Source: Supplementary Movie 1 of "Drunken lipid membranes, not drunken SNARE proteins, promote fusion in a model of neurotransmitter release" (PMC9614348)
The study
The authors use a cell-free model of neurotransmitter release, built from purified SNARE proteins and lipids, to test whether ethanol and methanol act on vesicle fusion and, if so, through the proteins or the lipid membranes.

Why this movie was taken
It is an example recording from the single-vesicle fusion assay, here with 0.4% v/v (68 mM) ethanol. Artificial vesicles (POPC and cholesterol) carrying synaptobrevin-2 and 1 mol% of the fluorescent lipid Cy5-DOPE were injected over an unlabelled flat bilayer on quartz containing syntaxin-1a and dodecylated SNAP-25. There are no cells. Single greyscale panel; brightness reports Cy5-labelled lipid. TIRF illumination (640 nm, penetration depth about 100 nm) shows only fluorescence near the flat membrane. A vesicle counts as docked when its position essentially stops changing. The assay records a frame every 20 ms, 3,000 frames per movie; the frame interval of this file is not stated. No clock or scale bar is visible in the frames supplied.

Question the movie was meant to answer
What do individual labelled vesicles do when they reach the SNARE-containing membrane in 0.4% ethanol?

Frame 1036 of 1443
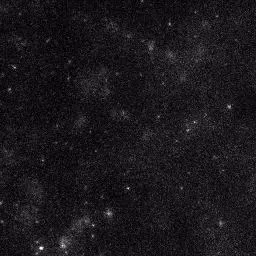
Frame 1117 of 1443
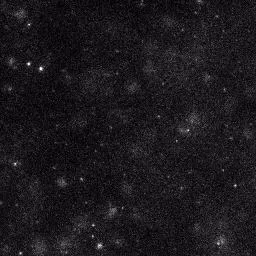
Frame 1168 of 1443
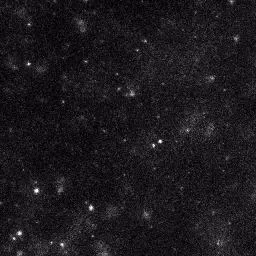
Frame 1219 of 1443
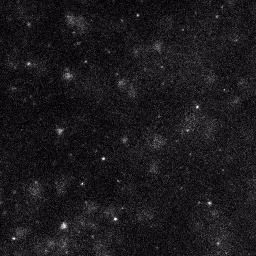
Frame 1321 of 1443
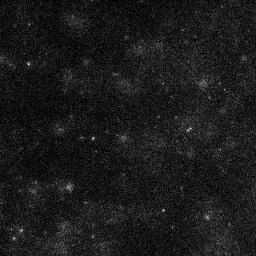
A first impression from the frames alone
A docked vesicle abruptly loses about half its Cy5-DOPE signal but stays compact: candidate partial lipid transfer or hemifusion. Seen: after about 400 frames at its site, this vesicle loses about half its brightness within about 9 frames, briefly looks broad, and leaves a dimmer compact spot. Its earlier bleaching is much slower. Established knowledge: merging only the outer leaflets can transfer roughly the outer-leaflet lipid and leave the inner-leaflet dye in the vesicle. Inference: the half-loss matches that expectation. Two overlapping vesicles, one of which fused or left, would look the same. The usual strong brightening was not noted.

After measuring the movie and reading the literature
Docked vesicle partly dims during a fusion flash
One artificial vesicle, docked for almost 400 frames, flashed and spread dye like an ordinary fusing vesicle, yet a compact spot of roughly half the brightness stayed in place; this single event cannot separate partial membrane merging from a second, unresolved vesicle fusing on the same spot.

First, what could not be tested: this is one event in one movie, with only a lipid dye and every third frame. No control movie exists, so nothing here concerns ethanol, and the mechanism is inferred.

In this assay a labelled vesicle appears as a compact spot when it docks; if it fuses, it flashes and its dye spreads into the flat membrane. This vesicle (x=93, y=225) docked at frame 757 and bleached slowly for almost 400 frames. The reader's central point holds: after an abrupt change at about 1141-1165, a dimmer compact spot stays in place to the end. Its signal falls from about 575 to about 305, leaving 0.52, then 0.46, then 0.43.

Three parts change. The brightening said to be absent is present: the light reaches 2.7 times its earlier level, as in full fusions here (median 2.6, n=13). A dye patch forms and persists. And after allowing for bleaching the loss is about 30-39%, not half.

Among flashes it stands alone: in 16 of 16 others on a measurable resident the compact signal fell nearly to nothing. But drops of this size are not special in themselves. Of 62 docked vesicles, 11 had a largest drop leaving 0.35-0.65, this one included, and nine of those kept a spot with little or no flash. This one is the lowest sustained level and the only one joined to a large flash.

Did one vesicle release part of its lipid, or did two share the spot? The added light fits one whole ordinary vesicle. Attributed to the compact signal lost, it requires a yield of 5.2, or 6.0-7.4 after bleaching correction; full fusions gave 2.1-6.7, and 14 of 16 lie below 5.2. That leans against partial transfer without excluding it. About 0.9 chance coincidence within a pixel of some resident is expected in the movie. Against a second vesicle: the remainder has not moved, no arrival is seen, and coincidence at this vesicle is about 3%. The flash position does not help. I put a second vesicle at about 62%, partial transfer at 30%, and bleaching or artefact at 8%. A content dye or outer-leaflet quenching would decide.

The paper neither reports nor plots such an event; it shows one full-fusion and one docked trace, scores late events as non-fused, and draws hemifusion only as a model. Intermediate dye levels are published for single SNARE vesicles (PMC4499801), and a review warns they may be brief pore openings. At most this adds one example of a known kind.

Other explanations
1. Partial lipid transfer by the resident (arrested hemifusion, or a pore that opened and resealed). About 30%. For: unchanged centre; PSF-wide remainder for about 290 frames; dye patch at the site; loss beyond bleaching and simultaneous with the flash; outlier among flashes (0.52 against at most 0.17 in 16 of 16). Against: high yield for the amount lost (14 of 16 lower, though not excluded); corrected loss 30-39%, not half; no repeat in 16; flashless drops of the same size are common.
2. Bleaching or fluctuation alone, with no fusion at the site. About 6%. For: 9 of 62 residents dropped to 0.41-0.63 without a flash, several near frames 1045-1060; vesicle 29,24 faded almost as much over the same windows by a cruder fit. Against: the flash and lasting patch.
3. Movement, defocus, scaling or repeated frames. About 2%. Against; focus was not otherwise measured.
Not discriminating: the flash centre moved 0.22 px, the median of full fusions. The rise of about 18 frames exceeds the 6-9 of 13 full fusions, but a flash over a surviving resident (85,202) also took 18.

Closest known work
Nearest opened: PMC4499801 (Schwenen 2015; passages opened): single synaptobrevin vesicles on SNARE pore-spanning membranes; vesicle dye that falls to an intermediate level is read as presumed hemifusion. Same: intermediate level of vesicle lipid dye. Different: two colours, pore-spanning membrane, no alcohol, many events. Left as new: at most one late example in 0.4% ethanol on a supported bilayer.
PMC8071798 (2020 review; opened): warns that such levels may fit a quickly opening and closing pore better than stable hemifusion.
PMC8631473 (polarised TIRF; passages opened): why light rises when labelled lipid enters a supported bilayer.
PMC5352705 (hemifusion review; passages opened) and PMC5352703 (Tamm-group assay review; passages opened): background. The latter cites Kreutzberger 2015, 'High cholesterol obviates a prolonged hemifusion intermediate' (PMC4621810), the nearest same-laboratory study; it could not be opened, so only its title is used.
PMC5374201 (myricetin-arrested hemifusion): search result only.

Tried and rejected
The spot at (60,189) was excluded: it appears only at about 1150 beside an older patch. Free-Gaussian volumes made the remainder look within the bleaching of three controls; the fixed-PSF fit showed an excess loss. An apparent 0.5-0.7 px centre shift of the added light looked like proof of a second vesicle, but full fusions shift as much. Three apparent partial losses (124,115; 164,180; 190,154) became near-total once the patch was separated. Four sites listed with them had no clean before/after comparison: 35,187, 32,68 and 151,135 had no measurable compact resident before, and 36,182 gained signal. My first draft compared yields on unequal definitions and called this event nearly out of range; recomputed, 2 of 16 full fusions match it at 6.0. The first draft also searched half-losses only among flashes; the search over 62 residents found flashless ones. The background was distorted by a neighbouring fusion near frame 985, so the main comparisons start at 1050 or later; the exponential bleaching fit, however, spans 760-1116. One script failed and was rerun.

